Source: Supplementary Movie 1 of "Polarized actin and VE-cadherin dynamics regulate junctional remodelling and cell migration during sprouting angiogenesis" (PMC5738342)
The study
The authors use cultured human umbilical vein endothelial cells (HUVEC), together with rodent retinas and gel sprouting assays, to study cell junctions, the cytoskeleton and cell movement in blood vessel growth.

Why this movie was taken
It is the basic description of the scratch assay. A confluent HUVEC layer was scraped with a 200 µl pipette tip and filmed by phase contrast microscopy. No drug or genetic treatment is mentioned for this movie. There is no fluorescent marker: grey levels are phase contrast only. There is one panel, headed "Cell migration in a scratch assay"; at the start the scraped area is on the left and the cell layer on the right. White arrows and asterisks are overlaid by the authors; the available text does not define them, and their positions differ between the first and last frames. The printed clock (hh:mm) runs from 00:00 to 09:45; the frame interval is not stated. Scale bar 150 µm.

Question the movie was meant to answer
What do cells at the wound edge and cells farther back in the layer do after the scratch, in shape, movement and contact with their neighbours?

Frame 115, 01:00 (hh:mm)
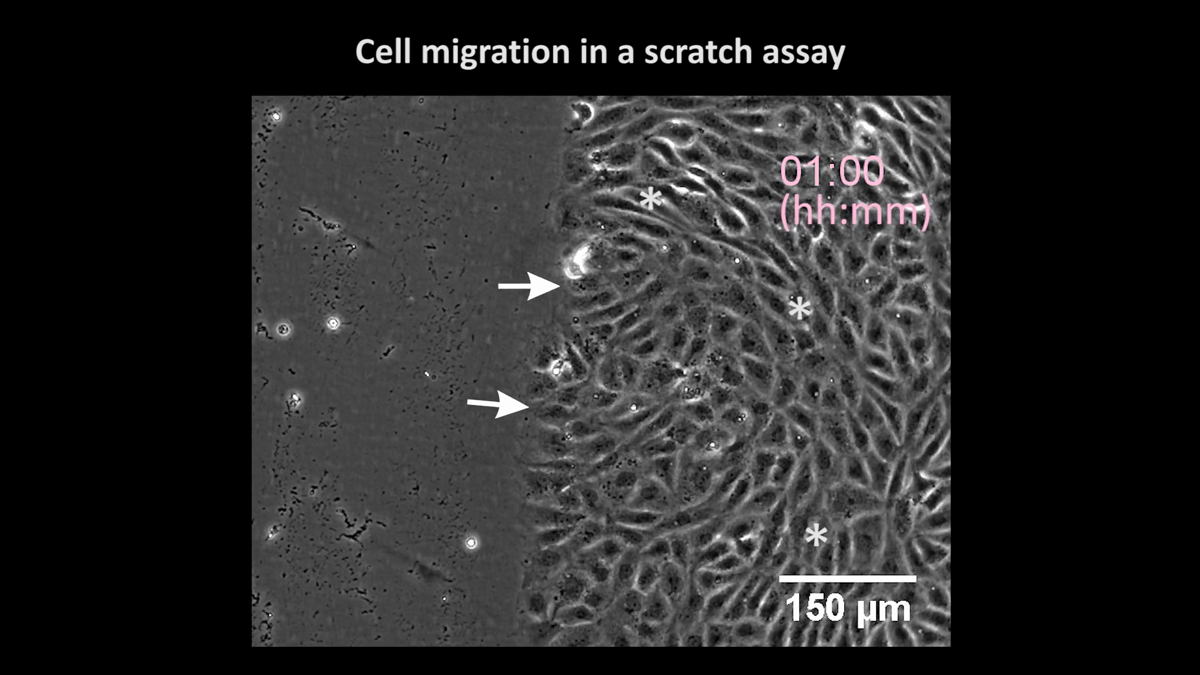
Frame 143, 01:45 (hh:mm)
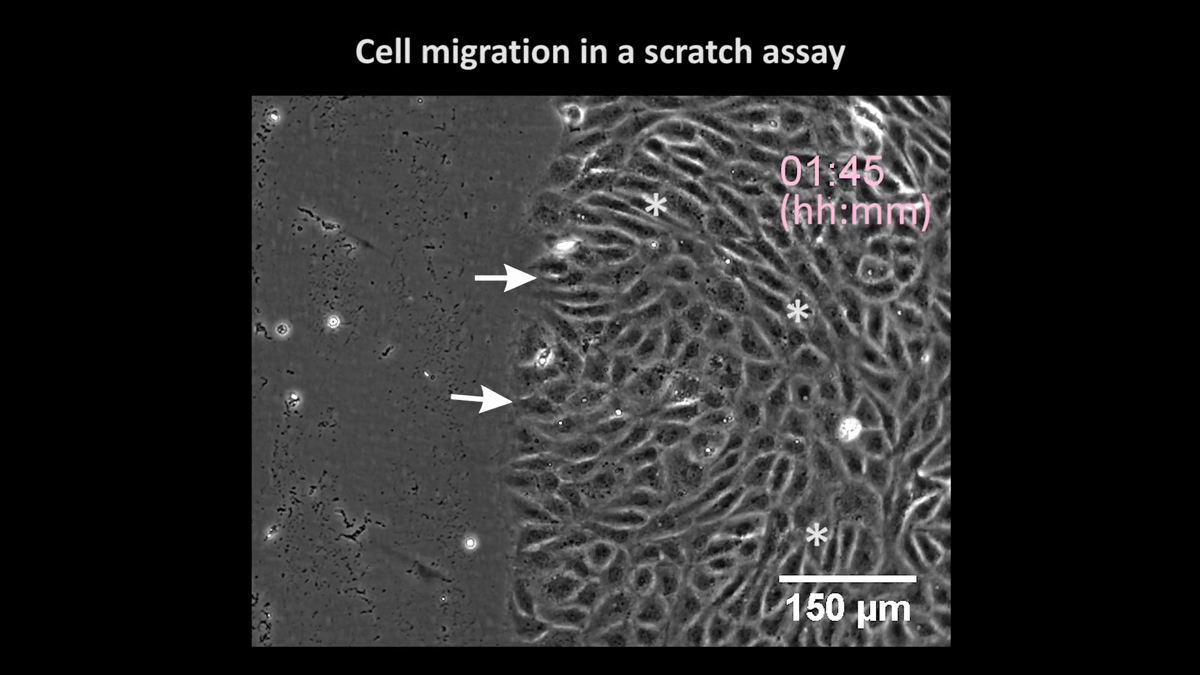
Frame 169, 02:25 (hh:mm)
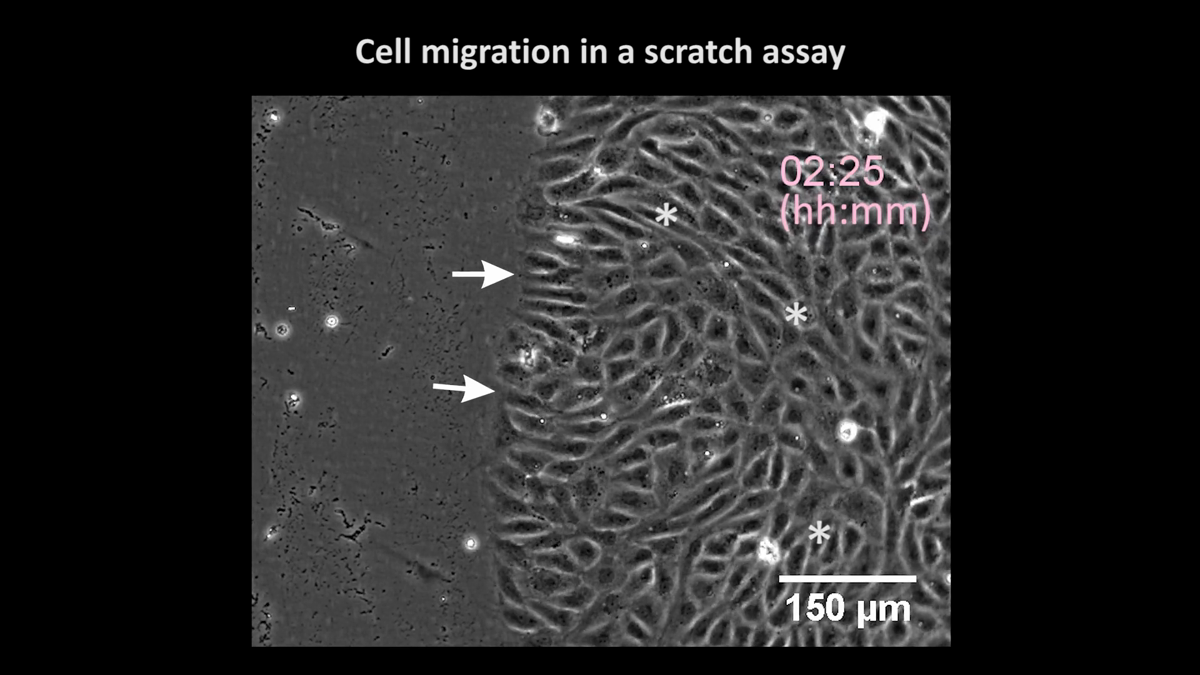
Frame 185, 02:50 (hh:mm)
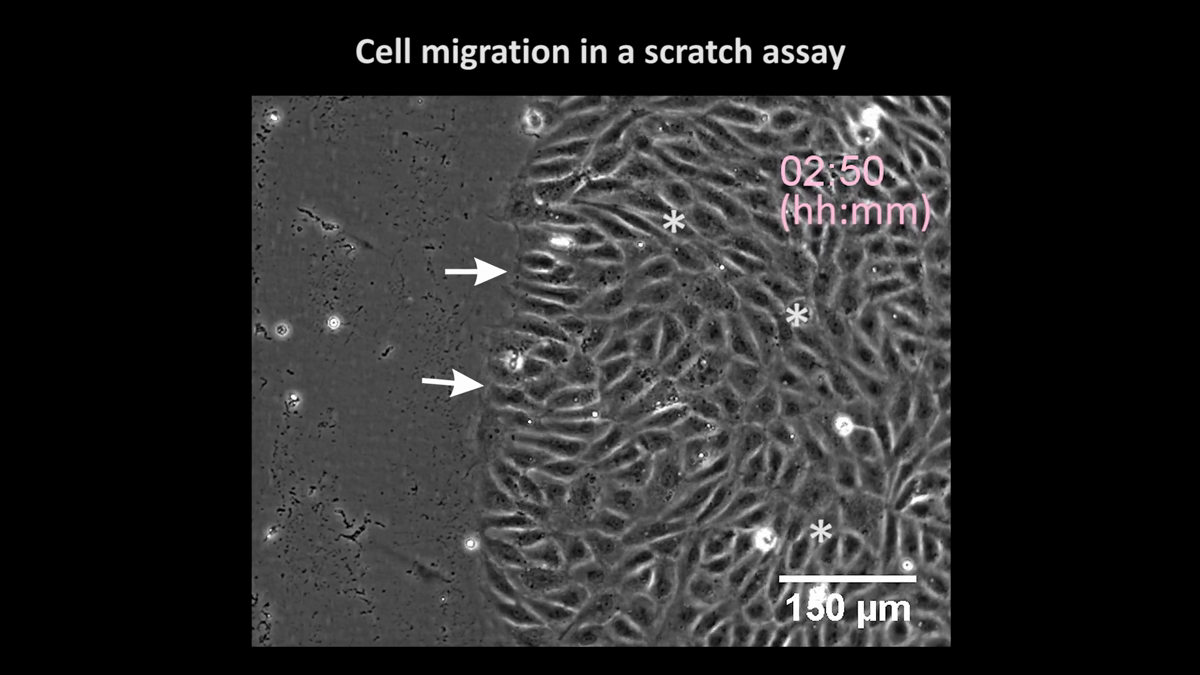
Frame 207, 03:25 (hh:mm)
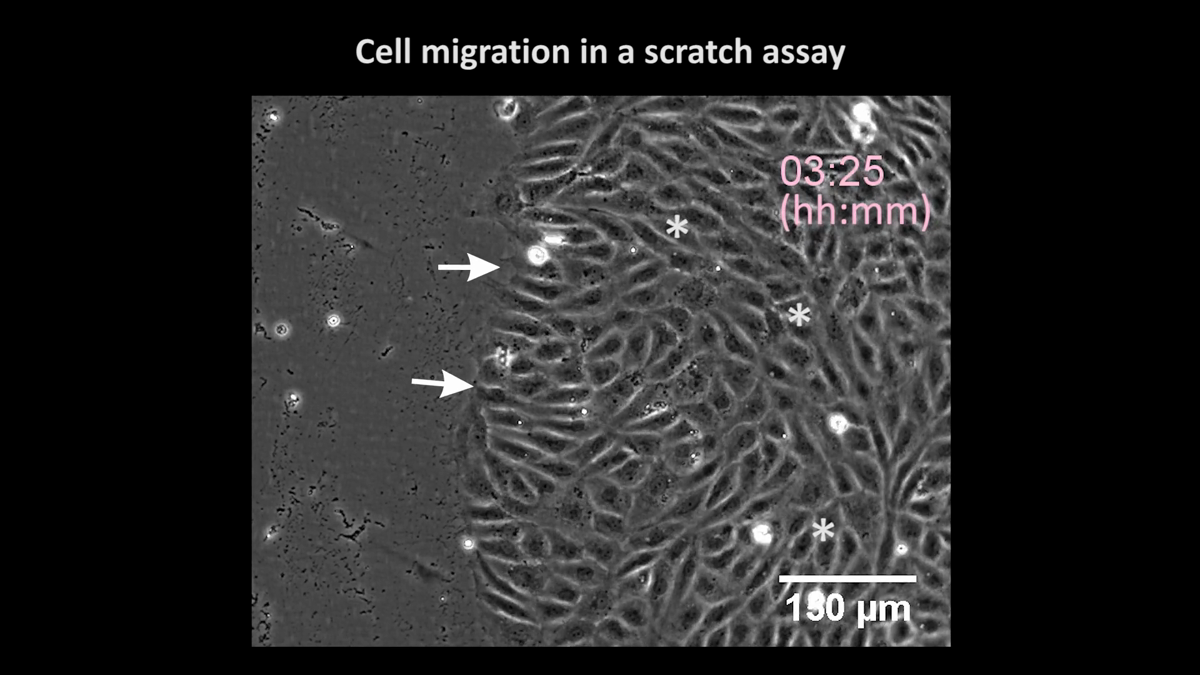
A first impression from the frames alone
Advance by convergent extension: the tongue narrows along the wound while lengthening into it, at roughly constant area. Seen: the sheet narrows along the border here and stretches toward the wound. Rough contact-sheet measurements put the along-border spacing between the elongated bright body and the granular clump at about 115 µm at 00:30 and about 40 µm at 09:45. These are physical markers, so the convergence is not only label drift. Over the same time the distance from the upper arrow tip to the riding particle grows from about 105 to about 300 µm. The two ratios, about 0.37 and 2.8, multiply to about 1. Inference: this tongue may advance largely by lateral convergence and neighbour exchange, with little net cell spreading or supply from behind, which differs from the notes' emphasis on spreading. Established: convergent extension is well known in embryonic tissues and needs junctions to be exchanged without separating. Caveat: the markers ride at different depths, and the clump may be loosely coupled.

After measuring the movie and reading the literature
Vessel-cell tongue narrows modestly, mostly late
As a sheet of human vein cells moves into a scratch, it mainly stretches and spreads; one strip of the front also narrows modestly in the second half of the film, but the near-threefold narrowing and lengthening first reported comes mostly from the choice of markers.

The first reader saw the arrow-led part of an endothelial scratch front narrow along the wound and lengthen into it, and proposed convergent extension with little cell spreading or supply from behind. The test that the claim most needs, directed neighbour exchange, came out against it: contacts lost and gained show no convergent-extension bias, and in the late window side-by-side contacts are lost more (13/21 versus 11/37), as in lengthwise shear. That test is noisy. Nuclear tracking and a second front could not be run; the other scratch movies are too close-up.

I registered the movie, computed flow and checked it against riding particles (4 of 5 agree within 7 px). The reader's distances can be reproduced but do not mean what was claimed. The bright body is an edge cell that rounds up. Its along-wound gap to the clump first grows from 106 to about 130 µm, then falls to 37-53 µm, while the straight-line distance falls only to about 80 µm: the pair rotates. The lengthening was measured to an arrow on a protruding edge; between material markers it is 1.7-2.1-fold.

Tissue patches give a plainer picture. The sheet stretches 1.5-fold toward the wound and narrows to 0.89, with area up 21-35% depending on method. The tongue front keeps its width and is sheared obliquely at nearly constant area. Segmented cells enlarge, although in the tongue that rise (35%) exceeds the rise in material area (6%), so it is partly a segmentation effect. The layer behind moves 64 µm forward. Front cells lengthen, aspect ratio 1.6 to 2.35. This is the elongation that the authors report and plot.

Something smaller survives. After about 5 h one strip behind the arrows narrows to 0.73-0.80 and lengthens 1.20-1.45-fold, in 11 cells tracked forward and 16 tracked backward, while the box below shortens. Cell width stays about 28 µm, a hint that cells slide past each other. But the interval on width is 0.58-0.96, a lower patch narrows as much over the whole film (0.78), and this is one strip in one movie. Cause is untested.

The paper passages, Fig. 2 and supplementary legends read here do not describe tissue narrowing; Supplementary Figs 1 and 10 were not viewed as images. The nearest opened paper covers endothelial leader clusters. The headline is mostly a marker effect on ordinary sheet migration.

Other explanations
1. Convergent extension of the whole tongue over the whole film, as claimed (about 5%). For: tongue-front area nearly constant (1.02-1.09); tongue mask area +6%. Against: along-wound stretch 0.95-1.00 over the film and 1.06-1.07 in the first half; main stretch oblique.

2. Biased neighbour exchange in the late strip (about 10%). For: flat cell minor axis while the strip narrows; some cells pass each other lengthwise. Against: in the late window 13/21 side-by-side contacts are lost versus 11/37 fore-aft (Fisher p 0.026), the opposite of the prediction and more like lengthwise shear; gained contacts 9 side-by-side and 11 fore-aft, no bias. Whole film, tongue: 15/30 versus 16/44, p 0.34. The test is weak: 18 of 271 contacts already score as lost after 2 images and 26 of 271 after 6 (124 of 271 at the end), and thin side-by-side cells are most error-prone.

3. Marker artefact (pair rotation, rounding of the body, arrow on a cell edge) as the main cause of the SIZE of the ratios (about 80%). For: gap ratio 0.35-0.5 against distance ratio 0.72-0.75; the early jump. Against: the strip still narrows when these bodies are not the markers.

4. Lengthwise shear and elongation without directed exchange. Not excluded and fits the contact data better than 2.

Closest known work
Nearest opened apart from the source paper: PMC4776176 (keyword passages), endothelial sheets on patterned strips with PIV. Same: followers aligned toward leaders, coherent migrating clusters, speed highest at the edge. Differs: "converging" means imposed pattern shape; no tissue strain or neighbour-exchange split in the passages seen. Left as new: only the measurement of modest narrowing at near-constant area in one late strip.
PMC5738342, source paper (opened): same movie; elongation, perimeter and closure, no strain.
PMC11658770 (not opened, abstract): fly convergent extension split into shape and T1 changes.
PMC4811803 (not opened, abstract): formalism separating shape change, rearrangement and division.
PMC6240100, PMC4961802 (not opened, abstracts): endothelial rearrangements in vessels and sprouts.
PMC3591275 (not opened, abstract): MDCK sheet migration model with neighbour alignment.
PMC13404738 (not opened, abstract): gap closure with tissue-wide extension-contraction and fluidization.
No paper on convergent extension at an endothelial scratch front was found in 8 keyword searches of open papers, a weak test.

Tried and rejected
Product 0.37 x 2.8 as an area: rejected, the two ratios use different objects and one uses an arrow. Whole-film convergent extension of the tongue: rejected by patch strain. "Little net cell spreading": rejected for the whole sheet; not cleanly rejected in the tongue, where mask area rises only 6% but segmented cell area 35%. "Little supply from behind": rejected, the rear layer moved 64 µm. Narrowing being special to the tongue: not supported, lower-mid width is 0.78. Stage drift: rejected, at most 5 px. Contact-loss orientation: ran, no convergent-extension bias, high error. Blob tracking of the body: discarded after about t36, it switched to the new ball. First flow run failed and was repeated in halves.

